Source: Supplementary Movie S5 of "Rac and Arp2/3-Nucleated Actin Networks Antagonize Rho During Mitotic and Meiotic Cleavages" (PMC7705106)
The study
The authors change the activity of Rac and of the Arp2/3 complex in dividing sea urchin embryos and in maturing sea star oocytes, film the cells live, and test how these proteins relate to Rho activity and to cell division.

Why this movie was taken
It is part of the baseline description of the first meiotic division, with no Rac or Arp2/3 perturbation described. It shows one oocyte of the bat star Patiria miniata, injected with a bicistronic mRNA for mCherry-Lifeact and GFP-tubulin and filmed during first polar body formation. White is actin (Lifeact); red is microtubules (tubulin); these are display colours. Single panel. The caption describes a 20 µm surface image taken at 0.5 µm intervals every 60 s, played at 5 frames per second. The file has 9 frames, so about 8 min if none were dropped. No clock or scale bar is visible in the frames supplied. The file was matched by number and caption; no label in the frames confirms it.

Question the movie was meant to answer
How are actin and microtubules arranged in the oocyte during first polar body formation, and does either change over time?

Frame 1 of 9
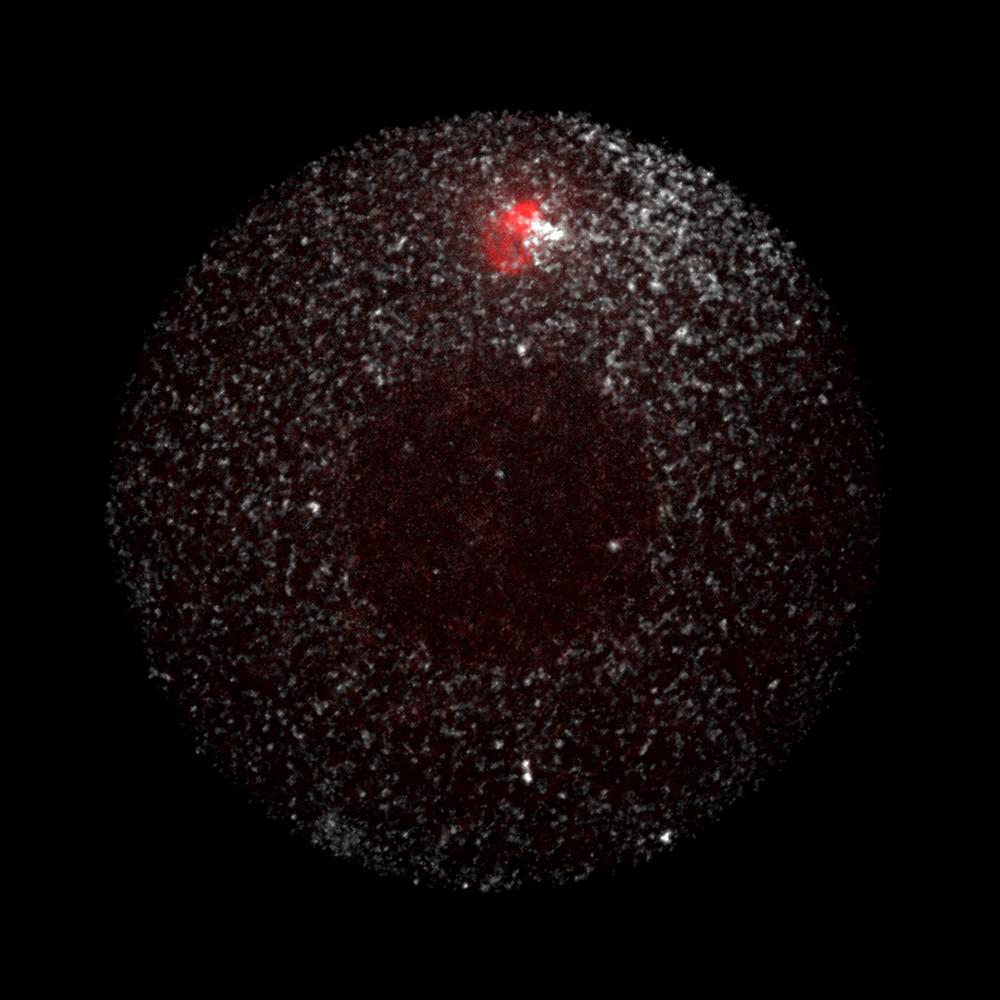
This is a sea star oocyte in meiosis I, a very large cell preparing to discard half of its homologous chromosomes in a tiny polar body. In sea star oocytes generally, the spindle docks at the animal pole with one end against the cortex. Rho then drives actomyosin contraction around that end, while Rac and Arp2/3 build branched actin that can shape or oppose it. Here, with no perturbation described, tubulin shows the division machinery and Lifeact shows F-actin, so the movie tests whether the two are arranged together and change as the polar body forms.

At this moment the oocyte keeps its microtubules concentrated in one compact, curved, two-lobed mass, probably the meiotic spindle or its cortical aster seen obliquely, which marks the animal pole. F-actin is already locally polarised: a dense patch abuts one side of the microtubules rather than encircling them, and cortex farther out on that side is also richer in actin. Elsewhere the cortex carries short, speckled actin clusters, plausibly microvilli and cortical bundles. The actin-poor centre probably reflects the optical volume missing the cortex there, not a real clearing. No polar body bulge or closed contractile ring is evident, so the oocyte is probably before or at the onset of extrusion, though chromosomes are unlabelled and the exact stage is uncertain.

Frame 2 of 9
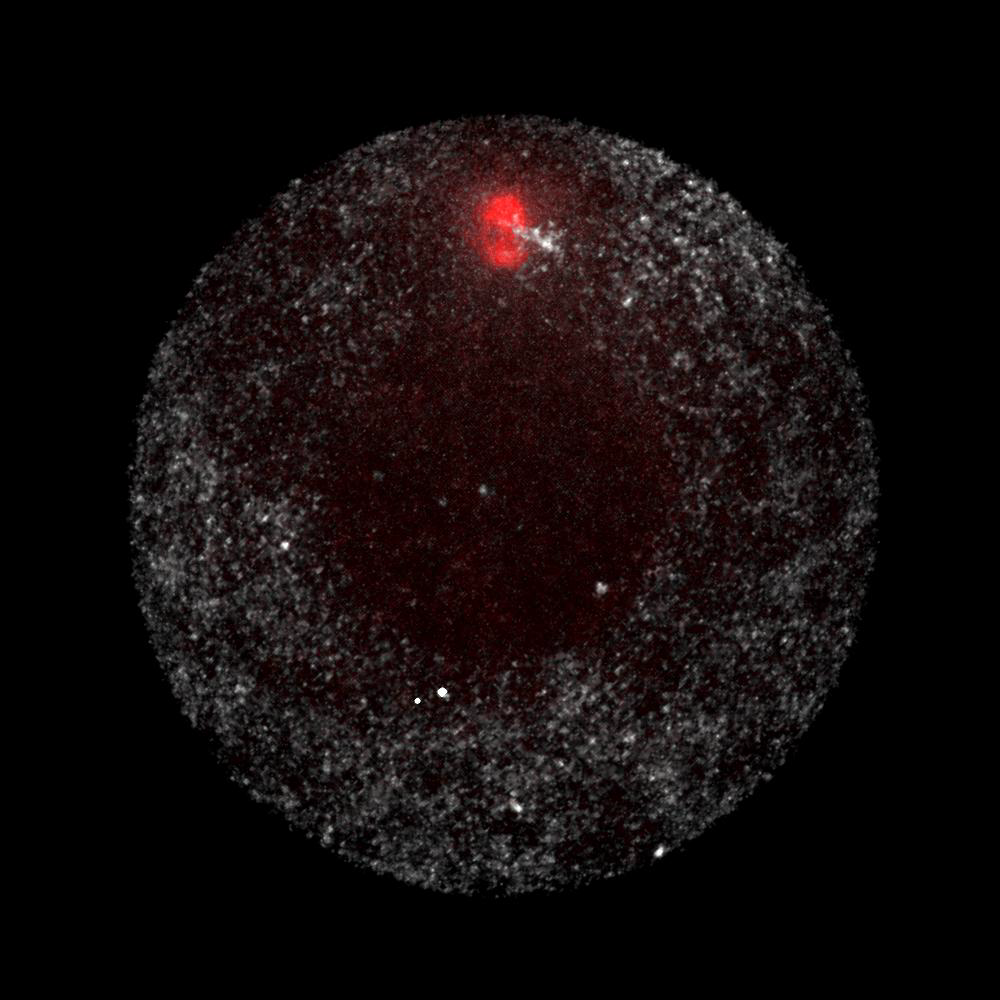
The oocyte has begun to rebuild its cortical F-actin, starting on the side opposite the spindle. There, sparse coarse clusters have given way to a finer, denser mesh and Lifeact has more than doubled, while around the animal pole and toward the centre the clusters have faded. Opposite changes at the two poles are hard to explain by focus alone. A vegetal start is what starfish oocytes are known for: actin accumulates near the vegetal pole first and the animal pole later (PMC3832532), and a Rho-driven contraction wave travels the same way (PMC5636809). One interval cannot yet show travel.

The meiotic microtubules are now sorted into two dense lobes with a tubulin-poorer notch between them, probably the two spindle halves seen obliquely, with a diffuse halo that could be astral microtubules. The F-actin patch beside them is smaller and dimmer, narrowed to a strand that runs into the notch. It is probably cortical actin lying over the spindle's attachment site, since a control oocyte of the same study seen from the side carries similar flecks there before any bulge. A one-sided furrow is less likely, but without labelled chromosomes or a visible bulge I can't exclude it.

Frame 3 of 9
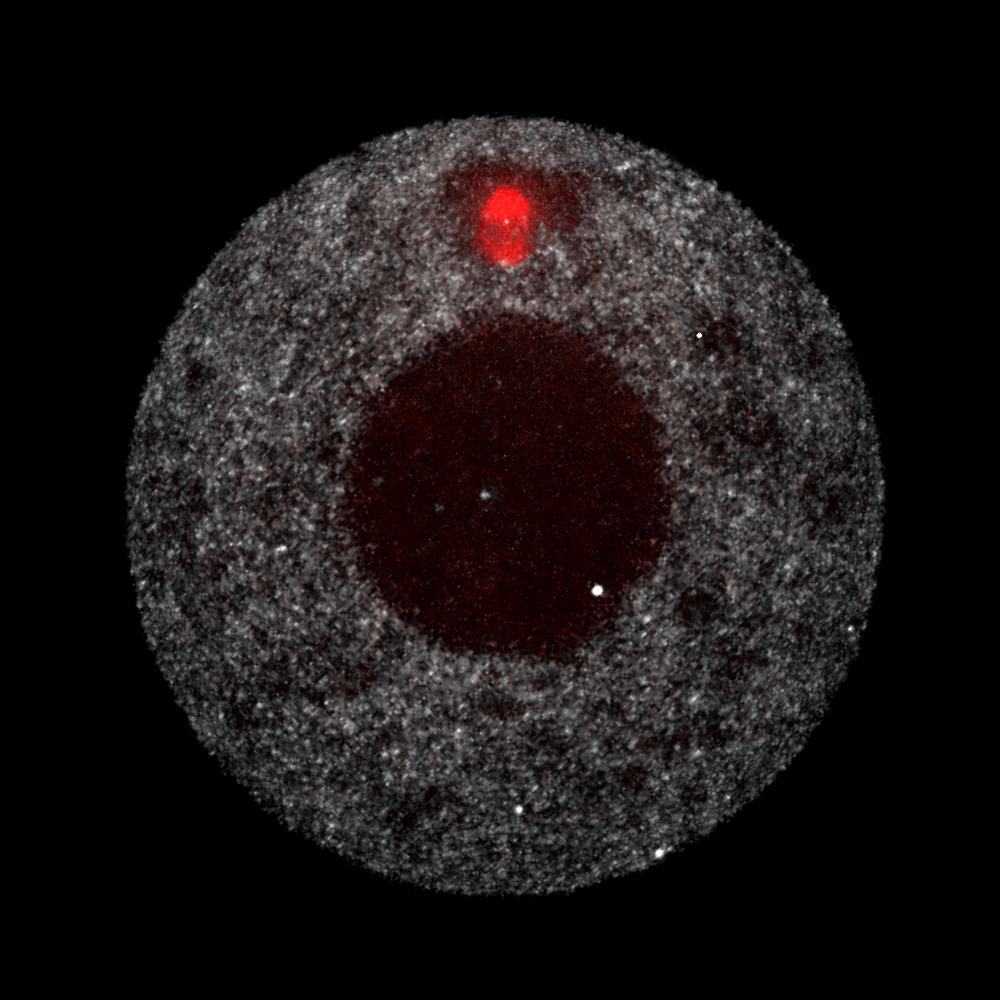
The oocyte's F-actin rise has now spread from the vegetal side over nearly the whole imaged cortex: Lifeact has at least doubled along most of the flanks within a minute and doubled again near the animal pole, so a dense, still slightly blotchy mesh covers the surface. The exception is a zone around the spindle, broadest at its outer end, where actin stays low and a diffuse tubulin haze persists. It may simply be the last cortex the rise has not reached, or the spindle may keep actin away from it. In starfish oocytes actin is known to fall at the top of the animal pole and rise around it, leaving a softer spot that can bulge (PMC3832532). Rho and Arp2/3 are not labelled, so this movie can't say which builds the mesh.

The dense actin patch beside the spindle has dispersed, which argues further against a one-sided furrow. The notch has largely filled and the outer tubulin lobe is brighter, perhaps as the spindle reorganises or shifts in depth. The oocyte outline and central dark area stay similar in size, so a focus shift alone poorly explains the actin rise. No bulge is clear yet.

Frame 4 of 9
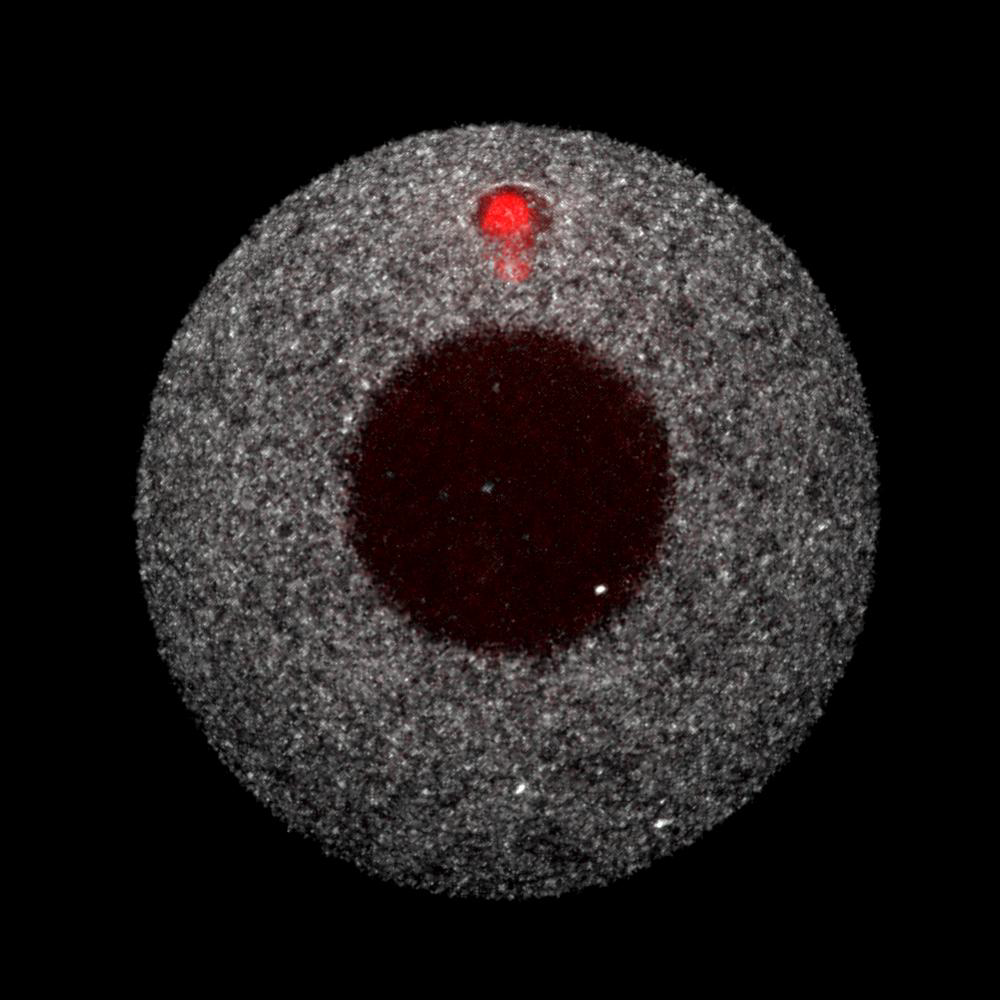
The oocyte's F-actin rise has reached the animal pole and closed in around the outer end of the spindle. The broad actin-poor zone has shrunk within a minute to a thin rim hugging one round tubulin-rich lobe, and a fine Lifeact arc borders its outer edge. This is probably the site of the forming polar body, with the arc marking its base or an early contractile ring; in a control oocyte of the same study seen from the side, a similar actin-poor halo surrounds the outer spindle half as it starts to bulge. In other oocytes, Rho-driven actomyosin contracts there; Rho is not imaged here.

The microtubule mass has kept its length but become unequal, with a bright outer lobe joined by a narrower, sparser bridge to a faint inner lobe beneath the actin mesh. That fits anaphase, with one spindle half at the bud site and the other staying in the oocyte, although no spindle elongation is seen. Bright actin lying over the inner half, or an obliquely tilted spindle, would also make it look dim.

The surrounding cortex is denser and locally finer and more uniform, so frame 3's rise was sustained. It is no longer balanced between the poles: Lifeact near the animal pole is now about 1.7 times that on the opposite side, up from about 1.2.

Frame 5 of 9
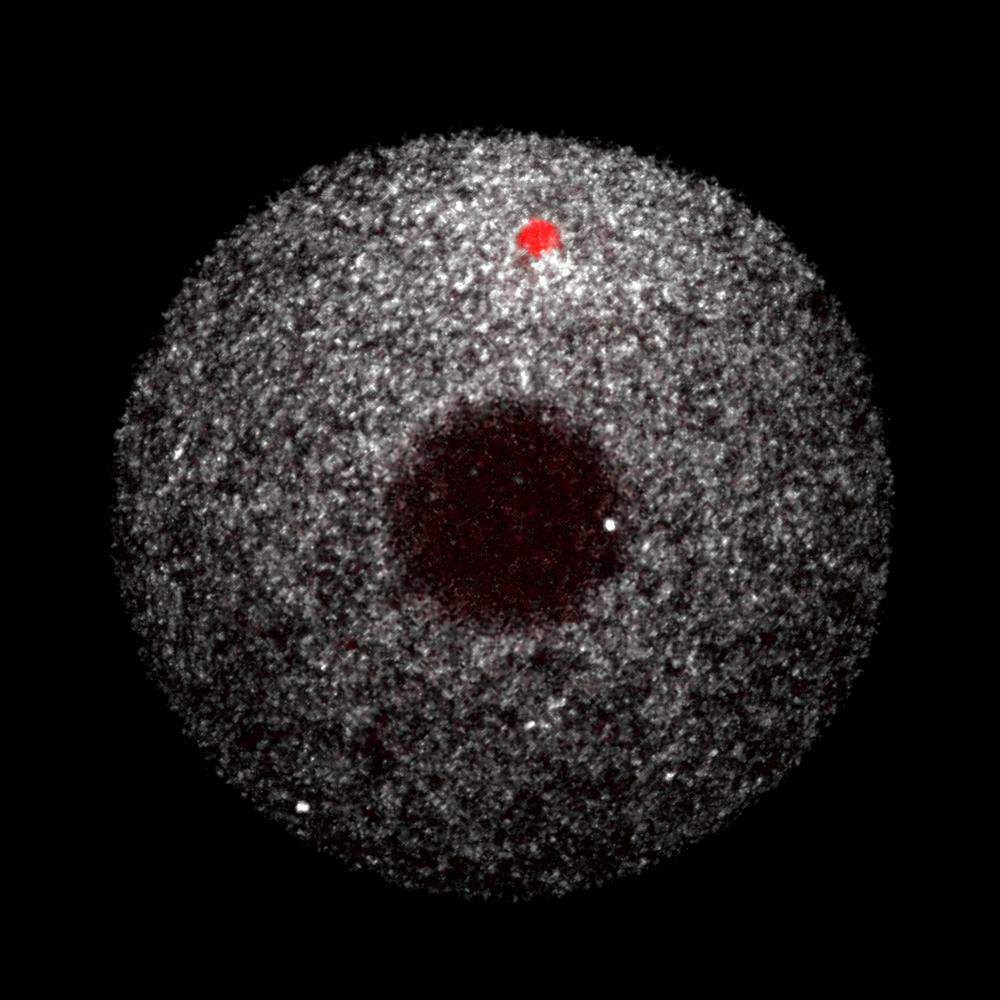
The oocyte's cortical actin rise has moved on to the animal pole and is already collapsing behind: Lifeact around the pole has climbed by about a third while the opposite cortex has lost nearly half of its signal and turned coarser. With the vegetal start three minutes ago, this makes a wave that swept from vegetal to animal pole. The oocyte outline has also widened across the animal–vegetal axis while the central gap shrank. A simple focus shift explains that pair poorly; the cell is probably flattening with the Rho-dependent surface contraction wave known to travel this way in starfish oocytes (PMC5636809).

Actin has closed further around the outer spindle half. The actin-poor opening is about half as wide as a minute ago and is now filled by one compact tubulin lobe, with the brightest F-actin clusters at its inner edge. The bridge and inner lobe have gone from view except for faint traces. Constriction between the spindle halves is possible, but much of this loss is probably bright actin hiding the inner half in the merged image, because a control oocyte seen from the side keeps its inner half where no actin overlies it. The fine outer arc is no longer distinct, so I can't confirm it was a contractile ring.

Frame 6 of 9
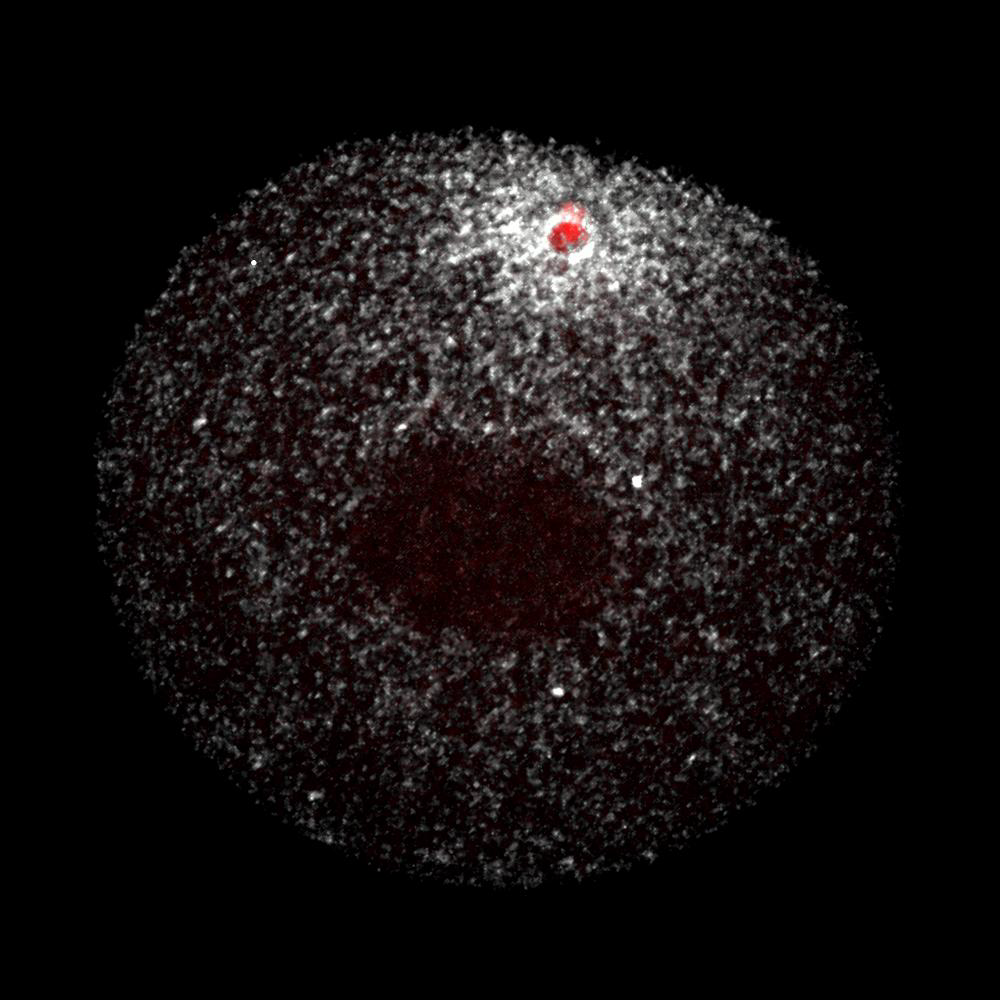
The oocyte now has a dense F-actin collar around its spindle, the clearest sign so far of cytokinesis at the animal pole. Lifeact encircles the bright tubulin lobe almost completely, where a minute ago only clusters lay on its inner side. A fainter tubulin patch has appeared beyond the collar, toward the animal margin, with a weaker trace on the inner side. The collar could therefore be a contractile ring squeezing midzone microtubules, with spindle remnants on either side. That would correct my assumption that the bright lobe is simply the outer spindle half. Alternatively, the lobe lies inside the polar body and the collar is the bud's own actin cortex.

F-actin has meanwhile thinned across the remaining cortex as it concentrated at the pole, where streaks converge on the collar. Cortical flow or local assembly with disassembly elsewhere could produce this. The oocyte outline has flattened slightly further along the animal–vegetal axis, consistent with a contraction wave reaching the animal pole, though Rho and myosin are not imaged.

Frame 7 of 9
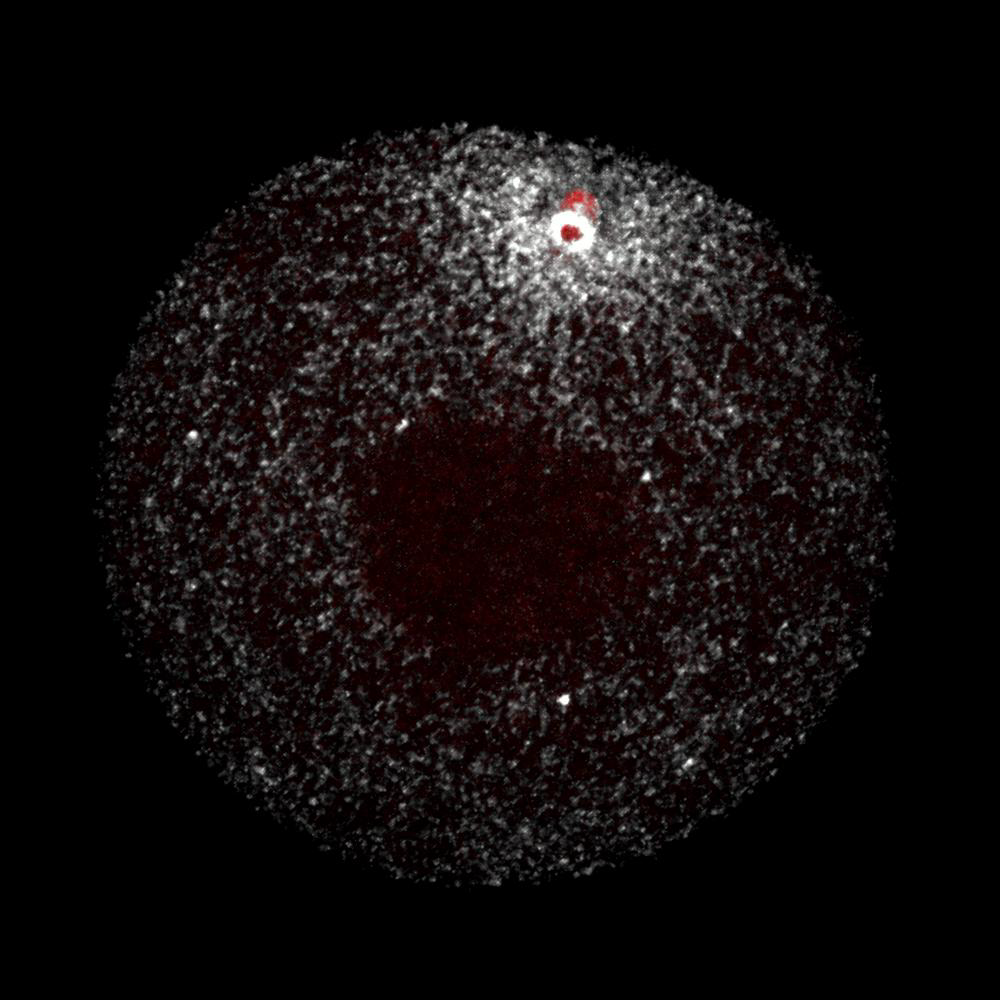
The oocyte has assembled what is very probably the contractile ring of first polar body cytokinesis, and the ring is closing on the spindle. The patchy collar of a minute ago is now a continuous, thick F-actin band. The tubulin-filled opening inside it has shrunk to roughly half its width and dimmed, while the band's outer edge has changed much less, so actin accumulated inward as the opening narrowed. The enclosed tubulin is probably midzone microtubules being compacted, though overlying actin may hide some.

The tubulin patch beyond the ring has grown into a brighter cap, probably the spindle half inside the polar body, which leans toward the animal margin; only a faint trace remains on the oocyte side. This favours the ring over my alternative of a bud cortex.

Away from the ring, F-actin has thinned across the animal half, while the vegetal half, which lost its mesh earlier, stays sparse and unchanged. That is what the trailing edge of a vegetal-to-animal wave should leave. The central gap has widened, though a slight focus change could contribute. Rho, expected to drive the ring, remains unseen.

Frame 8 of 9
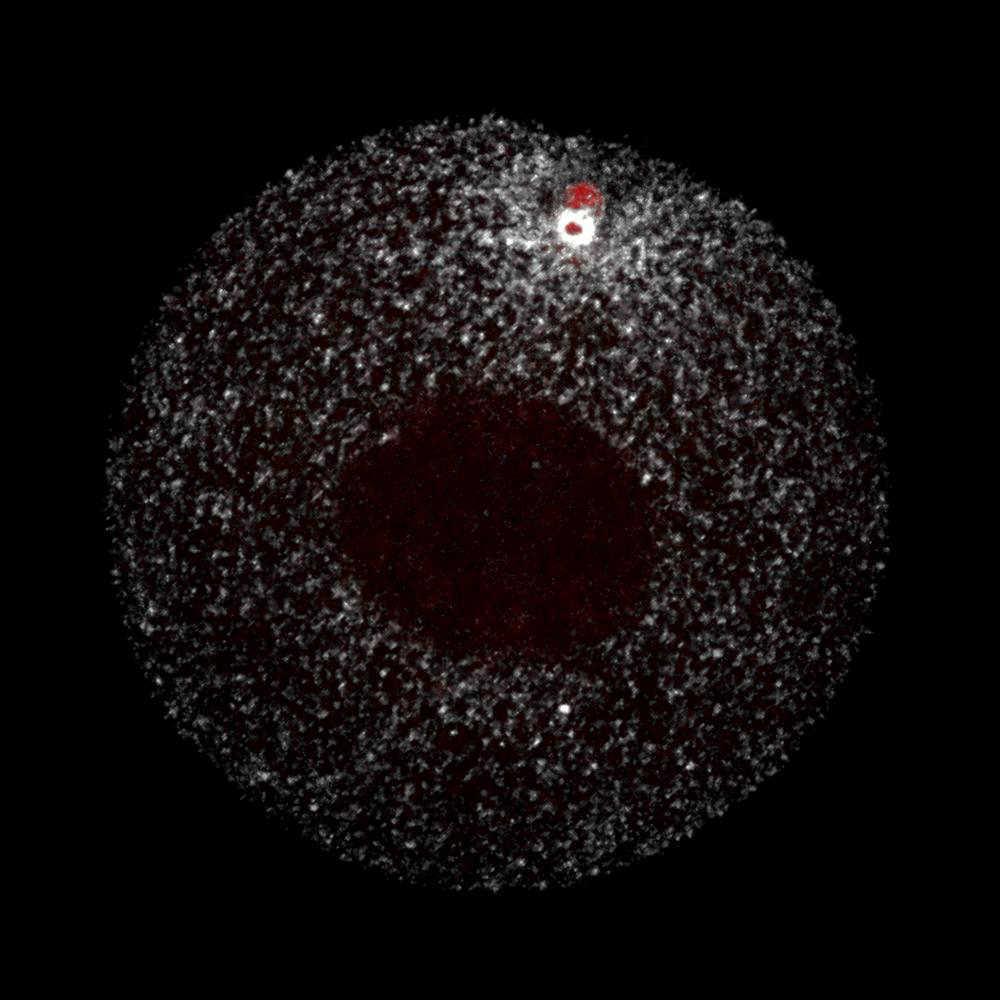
The oocyte is still tightening the contractile ring around its midzone microtubules, but more slowly than in the previous minute. The tubulin-filled opening has narrowed modestly into a slot, and the F-actin band's outer edge has now drawn in too. The whole ring is therefore contracting, rather than only gaining actin inward. Slowing could reflect resistance from bundled microtubules, which in many cells become the midbody, though resolution limits the measurement of so small an opening.

The tubulin cap beyond the ring is rounder and more solid, as expected if one spindle half is settling inside the polar body. Only weak tubulin traces lie on the oocyte side.

The surrounding animal cortex has lost much of its actin enrichment while the ring stays intense, so ring actin is maintained separately from the broader cortical rise. The oocyte outline has become nearly circular again and the central gap has widened, consistent with relaxation after the putative contraction wave. Abscission is not evident.

